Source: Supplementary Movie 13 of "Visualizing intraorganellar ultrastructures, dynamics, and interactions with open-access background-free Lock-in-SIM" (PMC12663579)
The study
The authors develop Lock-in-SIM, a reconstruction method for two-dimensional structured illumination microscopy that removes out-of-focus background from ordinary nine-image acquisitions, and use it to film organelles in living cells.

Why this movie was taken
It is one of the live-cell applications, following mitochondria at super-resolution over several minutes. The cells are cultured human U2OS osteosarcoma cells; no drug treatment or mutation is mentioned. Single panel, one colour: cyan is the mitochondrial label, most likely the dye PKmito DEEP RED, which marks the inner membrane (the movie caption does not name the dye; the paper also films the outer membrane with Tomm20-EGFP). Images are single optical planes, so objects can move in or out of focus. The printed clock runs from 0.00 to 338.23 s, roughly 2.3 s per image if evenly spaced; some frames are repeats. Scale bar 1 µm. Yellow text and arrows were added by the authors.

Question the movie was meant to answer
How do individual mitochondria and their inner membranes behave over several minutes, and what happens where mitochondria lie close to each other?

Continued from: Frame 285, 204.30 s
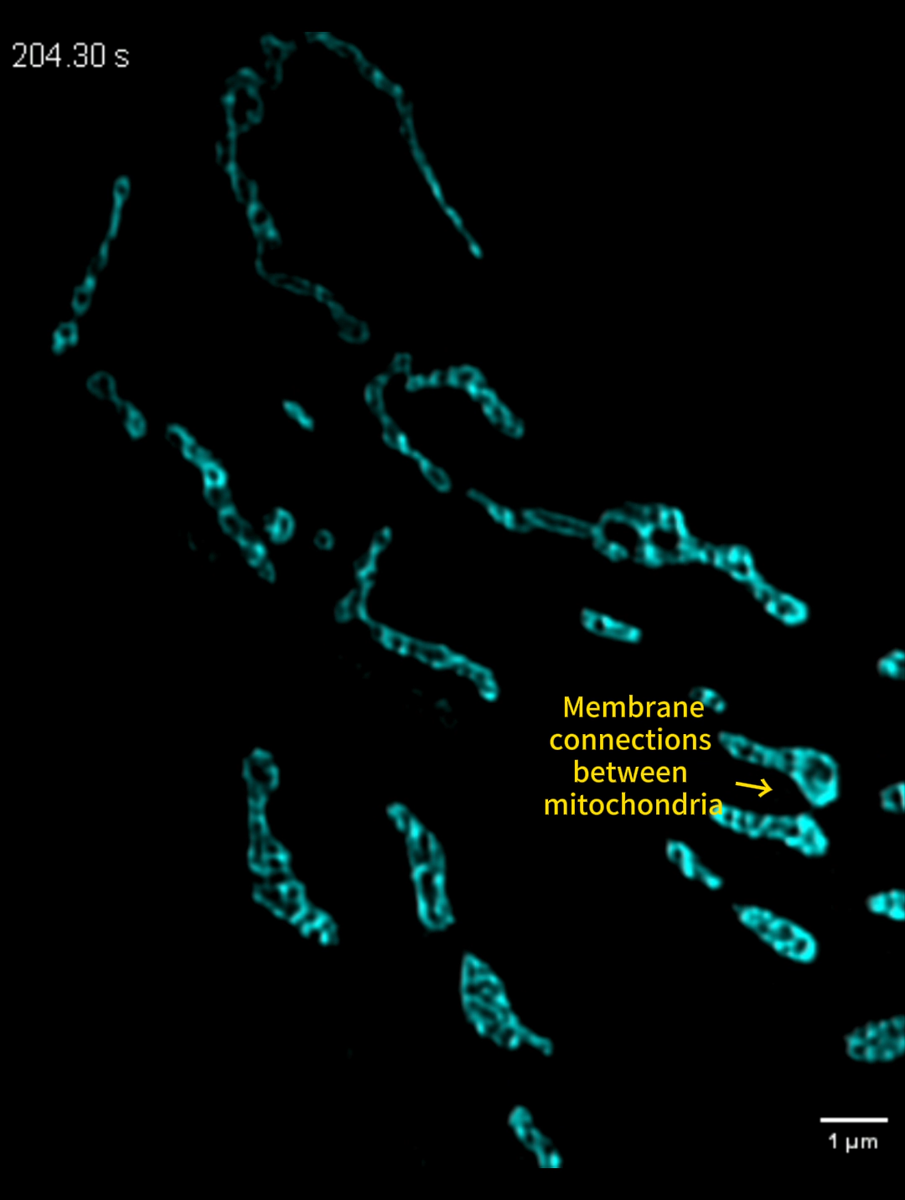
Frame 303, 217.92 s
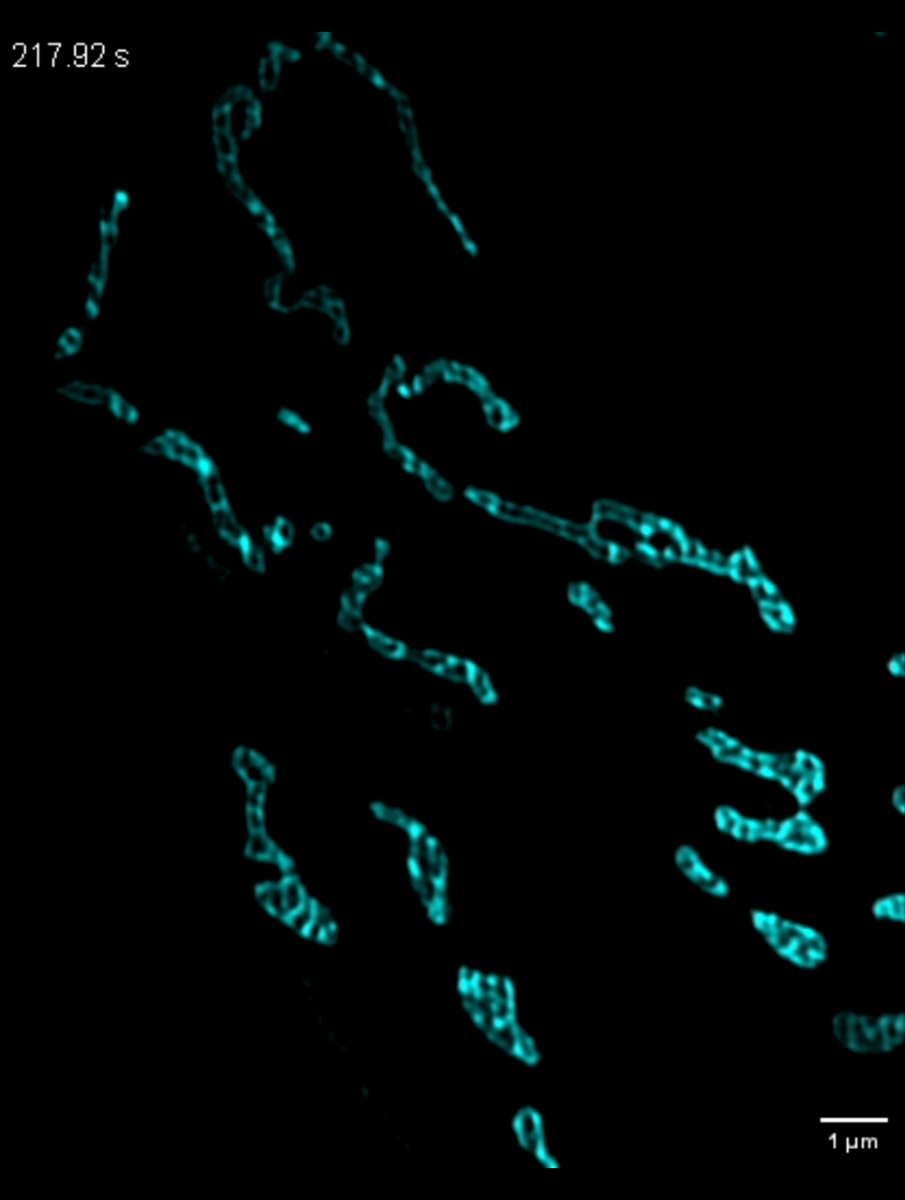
The linked pair reconnects at the same corner where it had seemed to part. The narrow gap seen at 204 s closes by about 211 s, and from 213 s both mitochondria are drawn to points that meet in a fine neck. Repeated re-formation at one spot suggests that a tether, or a membrane strand too thin or out of focus to detect, persisted through the apparent gap. The matched points suggest renewed pulling on it, though inner-membrane label alone cannot show matrix continuity.

The rod stays attached to the stem of the severed thread's daughter while its tip curls into a hook, so this join bears movement. That favours fusion or firm tethering over a chance touch.

Shape exchange between heads and tails continues below. One tadpole draws its thin tail into a broad, crista-filled body, while its neighbour's upper end thins into a tail. Another narrows at its middle, leaving a lower half with clear transverse cristae.

At the base of the severed thread, clustered rings open into one longer loop. At the cell's far edge, the neck behind a rod's rounded end is too faint to resolve at 218 s, which one image cannot tell from a division.

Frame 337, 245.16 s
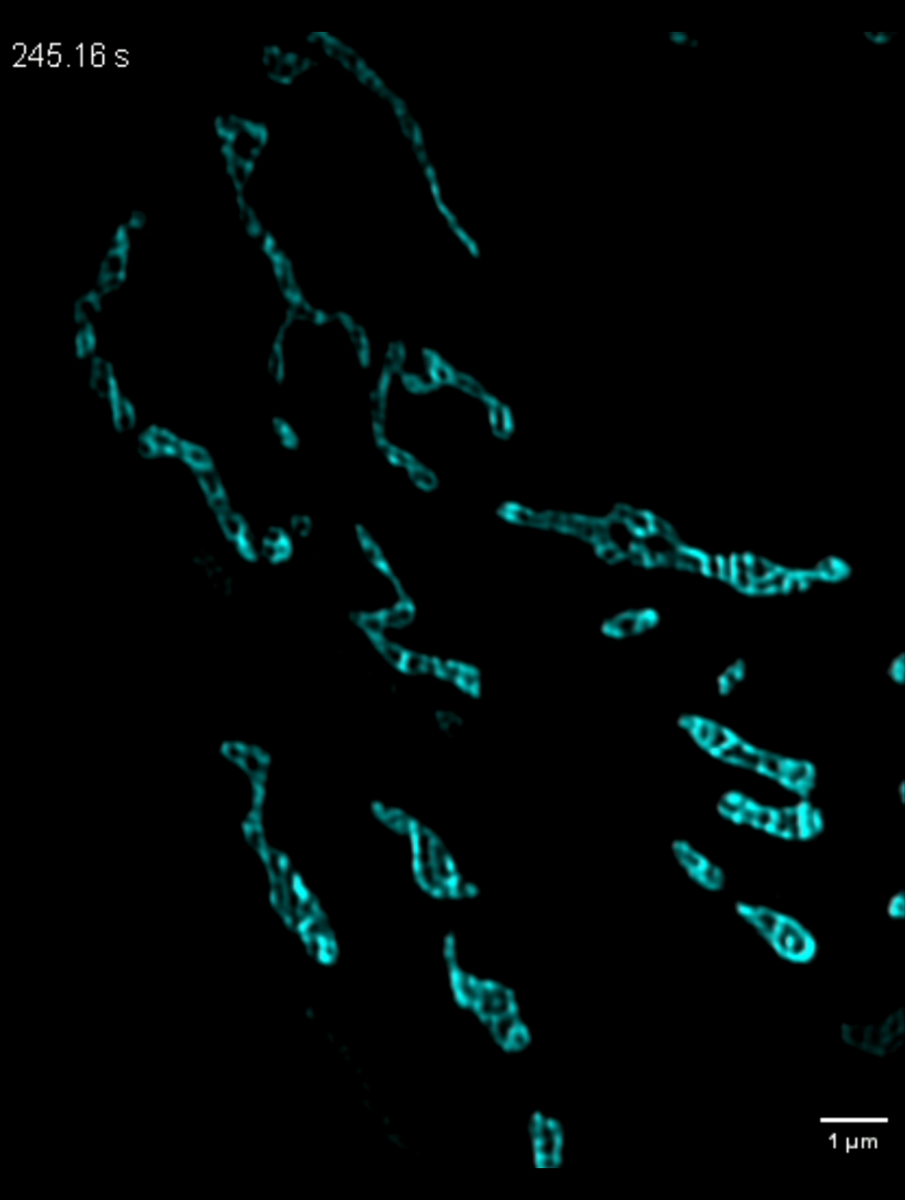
Several mitochondria now send out thin membrane tubules from their sides or ends, resembling the KIF5B-driven dynamic tubulation described in other cells (PMC7478960). In the ring-bearing mitochondrion, a bump at the bend near one end becomes a narrow branch by 231 s and extends about 1 µm in the next 4.5 s, a pace compatible with a kinesin-type motor. The old hooked end shortens into it, and by 245 s the arm is straight with closely stacked cristae, so membrane has probably been redirected into the new branch. The severed thread likewise draws a slender branch from its bend.

Such pulls can fail: a tadpole below extends a fine tubule at 227 to 231 s, then retracts it to a nub by 236 s.

The join between the rod and the thread's daughter looks weak at times until about 240 s, then the two share one outline by 243 s, as expected if they are fusing.

The linked pair stays joined at its corner while the upper head narrows, and the fine neck shortens again. The rod's rounded end at the far edge is plainly attached by 222 s and later forms part of an end-to-end chain, so it had not been cut off.

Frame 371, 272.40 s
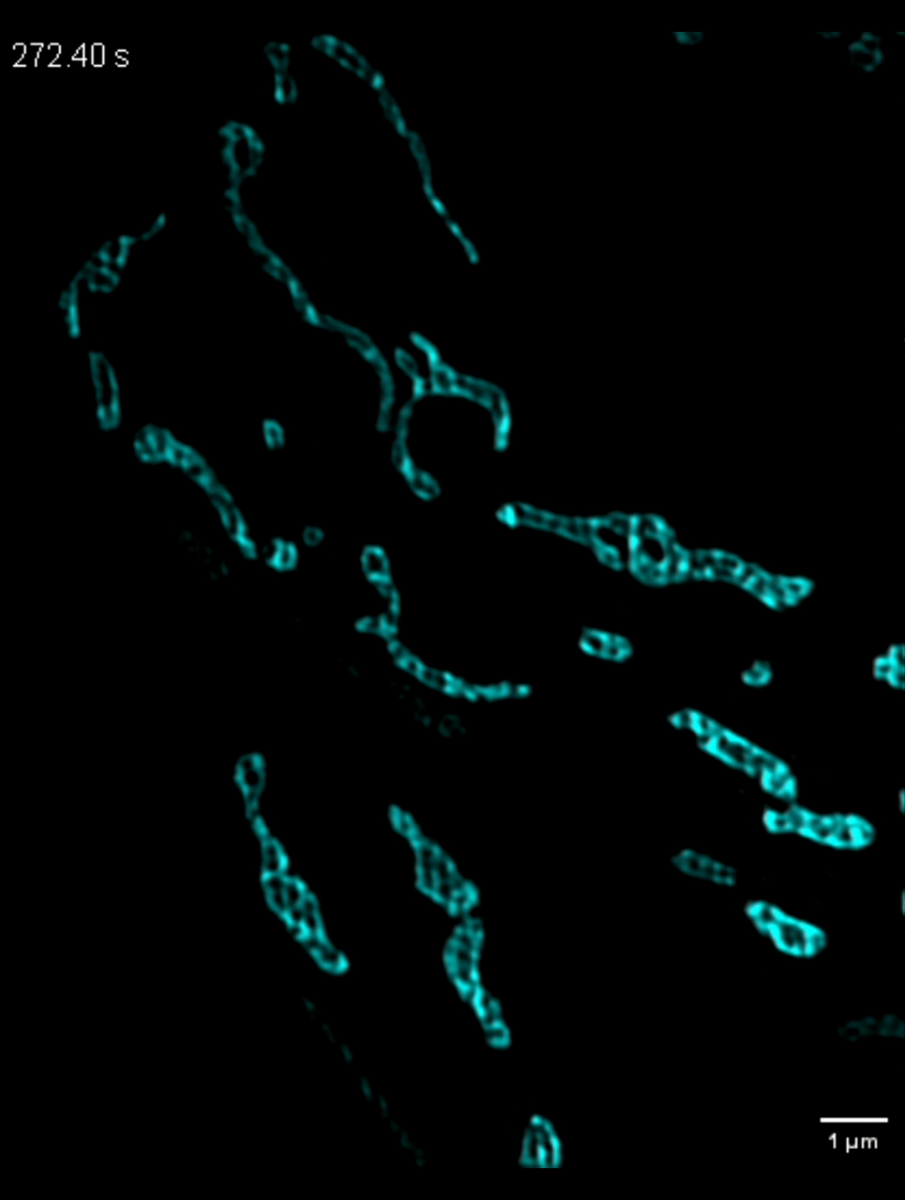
The lower partner of the linked pair slides lengthwise past the upper one while the link persists, so their contact shifts from near its far end to near its opposite end, almost 1 µm along its side, mostly after 254 s. A mobile tether or a sliding membrane junction could do this. The link is therefore not fixed to one spot on both partners, and contents exchange remains untested.

The rod and the severed thread's daughter now move as one branched mitochondrion, with unbroken label across their join and the old end of the daughter's stem left as a stub beside it. A tip-to-side fusion probably made it, though only a matrix marker could prove shared contents.

Tubulation continues, with mixed outcomes. The severed thread loses the slender branch at its bend by about 259 s, then its other arm lengthens by roughly 1 µm beside the branched mitochondrion. The zigzag mitochondrion unbends into an arc and sends out a thin tip that lasts, as expected if a motor keeps hold.

The lower tadpole again redistributes volume, its tail thickening as its head slims, and comes end-to-end with its neighbour; fusion is not shown.

A small mitochondrion beneath the pair dims from about 259 s, through defocus or dye loss.

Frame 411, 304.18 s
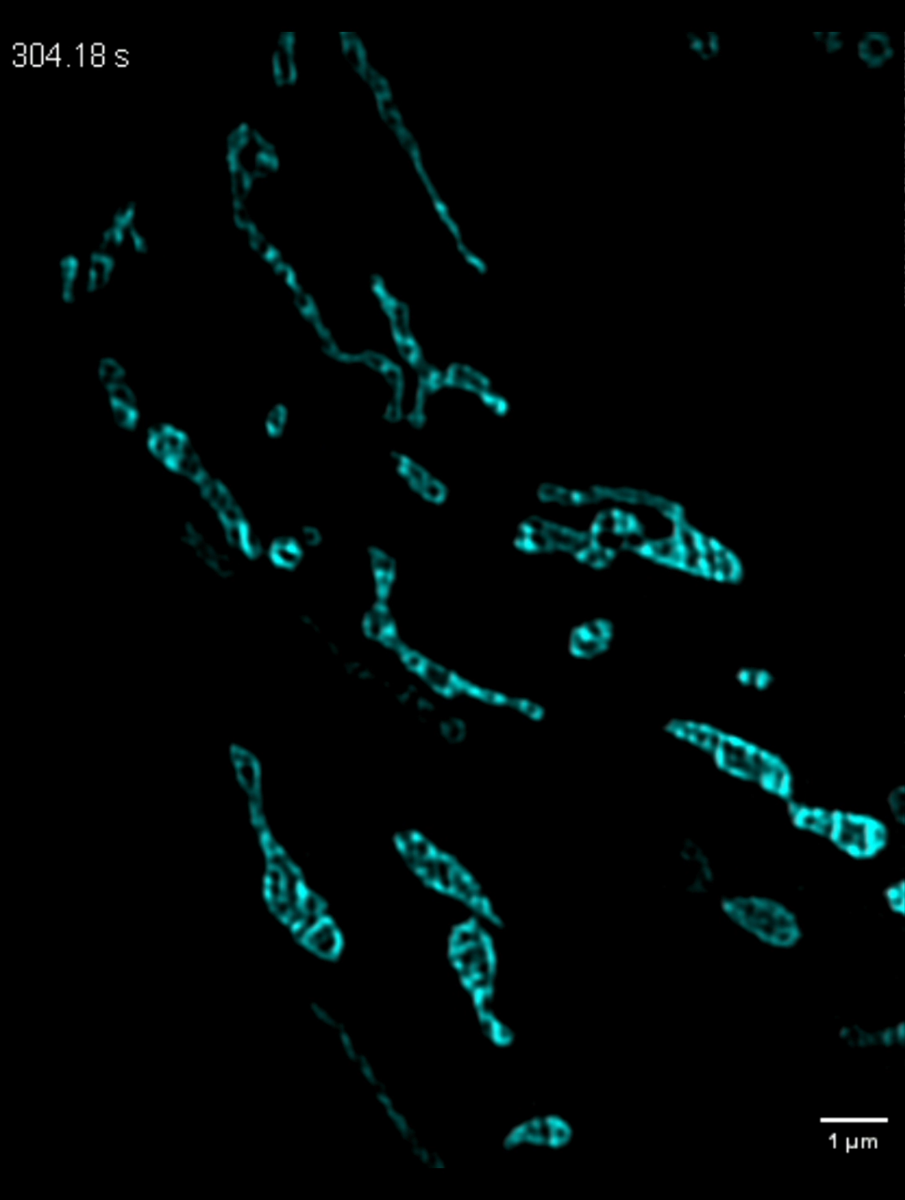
The ring-bearing mitochondrion redirects membrane into a side tubule while its main axis shortens by more than 1 µm. A thin process beside the rings, clear by 288 s, grows about 2 µm in the next 7 s into an arm that runs back along the parent. The arm could be pulled out by a motor or peeled from the ring as it opens; the speed, near 0.3 µm per second, suits a motor. It reaches at least 2.5 µm by 302 s, then recoils by more than 0.5 µm in about 2 s, as if a hold were lost. The retracting end meanwhile broadens, its cristae still crossing it.

The branched mitochondrion beside the long thread's tip divides at a new place: its lower arm thins and parts by 295 s, leaving a crista-bearing fragment of about 0.8 µm. The stub that stays on the rod was part of the thread's daughter, so membrane has probably passed from one organelle to the other by fusion and then division.

The linked pair finishes sliding. The lower partner's overhang disappears by about 281 s, and the two sit end-to-end on a fine neck that holds throughout.

The tadpole's pointed tip slips alongside its lower neighbour, favouring contact over fusion.

The dim mitochondrion breaks into faint patches, and its neighbour rounds and dims while the linked pair stays bright. General bleaching is therefore unlikely; local defocus or depolarization remains possible.

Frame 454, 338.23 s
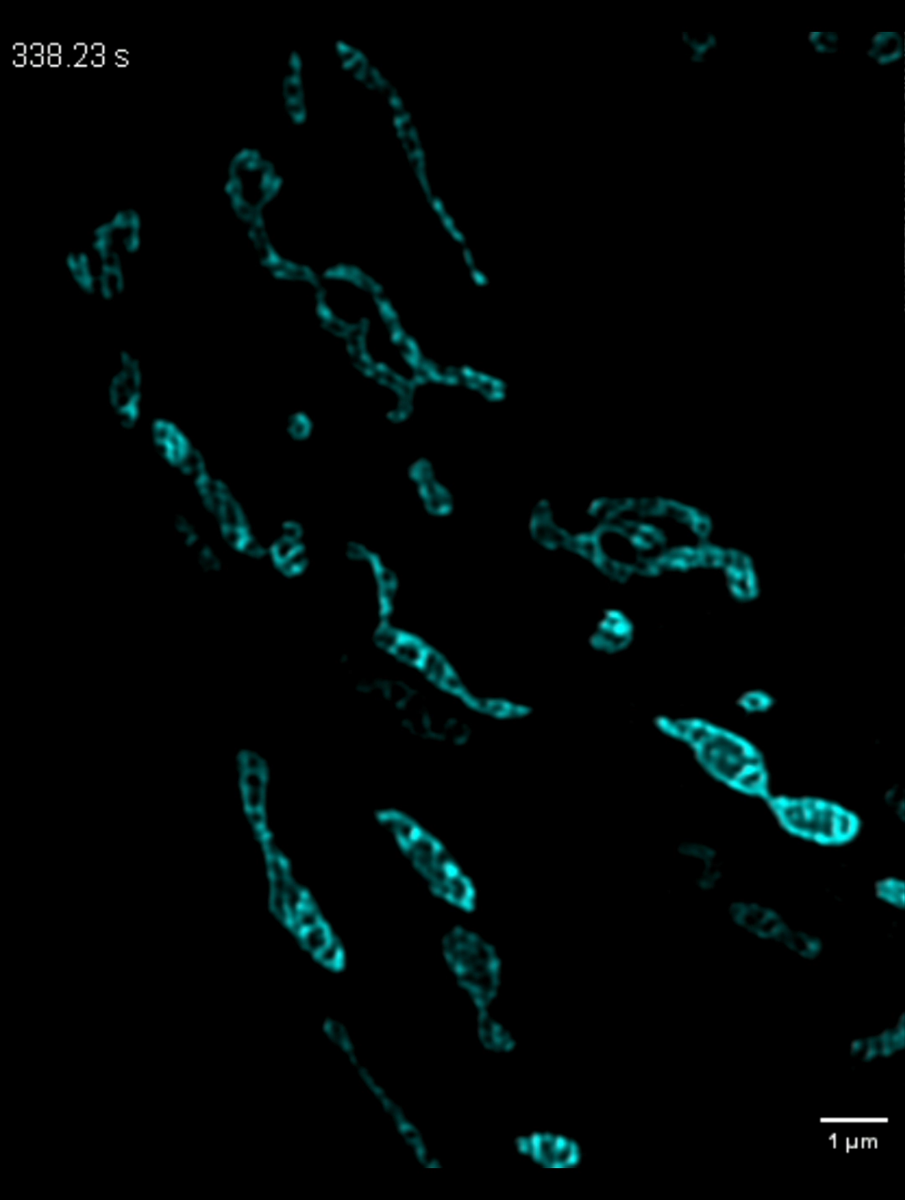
The long thread and the branched mitochondrion come together at two places, enclosing a loop about 2 µm long. At 322 s the thread's tip meets the branched organelle's lower arm, and by 329 s the meeting has become a smooth three-way junction. The opposite free arm then swings back and abuts the thread by 331 to 338 s. The smooth junction favours fusion at the first site; tethering or overlap could still explain the second. The fragment shed earlier stays separate, supporting scission.

The ring-bearing mitochondrion pulls its side arm back by a further 0.5 µm or so between 304 and 309 s. The arm then settles beside the ring while the opposite end bends into a hook, so that tubule was transient.

The linked pair keeps its neck, but both bodies become spindles tapering toward it, with cristae rearranging inside, most clearly in the upper one.

The former tadpole withdraws its pointed tip from its lower neighbour, leaving a gap; contact without fusion fits. That neighbour then dims, and the mitochondrion dimming beneath the pair fades further and becomes beaded. In contrast, the mid-field mitochondrion that had vanished regains a faint outline of its full length, to roughly a third of its former signal. A reversible loss fits movement through the focal plane better than lasting damage.

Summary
Mitochondria in this U2OS cell keep changing shape, contacts and number, probably through motor pulling, membrane tension and division and fusion machinery, none of it labelled here. The inner-membrane label shows cristae rearranging throughout. A bent mitochondrion and its neighbour broaden a thread-like link into an X-shaped junction by 48 s. The link thins, drops below detection at 125–127, 152–154 and about 202–209 s, and returns each time. The partners then slide past each other (mostly 254–281 s) and end as two spindles on a fine neck. A rod's tip meets a long thread by 59 s, and the thread breaks near there by 70 s. The cut-off daughter touches and leaves the rod, rejoins its tip by 195 s, and shares one outline with it from about 243 s. That branched mitochondrion divides at a new place by 295 s, and from 322 s the thread's upper piece joins its remaining arm. A tip fragment is shed elsewhere by 82 s, while several constrictions relax by 145 s. Tadpole-shaped mitochondria move volume between head and tail (172–218 s), and thin tubules extend and often retract (79, 227–309 s).

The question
The movie answers partly. It clearly shows that individual mitochondria bend, swell, thin and rearrange cristae within seconds to minutes (172, 245 and 338 s). Close neighbours stay linked by a fine neck (95 and 338 s), touch and part (rod and daughter, 163 s), or merge outlines (the same two, 243 s; thread and branched mitochondrion, 329 s). Contact preceding a break is visible between 59 and 70 s, and the gap persists at 95 s, which supports neighbour-mediated fission. One event cannot prove cause, and ER and DRP1 are unlabelled here; in the paper's companion two-colour movie, Drp1 spots sit at such a parting site. Inner-membrane label in one optical plane cannot show matrix continuity, so fusion is probable but unproven.

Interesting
First, the rod that met the thread before it broke later gains membrane from the cut-off daughter, because the 295 s division leaves part of the daughter's stem on the rod. Contact, division, fusion and a second division would hand a piece of one mitochondrion to another within four minutes. I am fairly sure of the sequence of shapes and less sure that the membranes fused. Photoactivating matrix GFP in the thread before the cut, with an outer-membrane marker and DRP1, would test it.

Second, the linked pair's contact shifts almost 1 µm along one partner yet survives. It could be a mobile tether or a sliding membrane junction. I am fairly sure of the sliding, unsure of continuous attachment during the three gaps, and unsure of the mechanism. Matrix GFP photoactivated in one partner, imaged fast in volume, would test continuity. Narrow necks on other mitochondria also relax without scission, so constriction may not commit a mitochondrion to divide; imaging tagged DRP1 would separate aborted division from passive thinning.

Third, single mitochondria fade while neighbours stay bright. The mid-field one, lost by about 191 s, returns to roughly a third of its signal by 331 s. One at the edge of the view dims and partly returns, and a thin one comes into view from about 218 s. Movement through the focal plane explains this best, with moderate confidence; reversible depolarization remains possible. A potential-independent marker beside a potential-sensitive dye, imaged in volume, would decide.

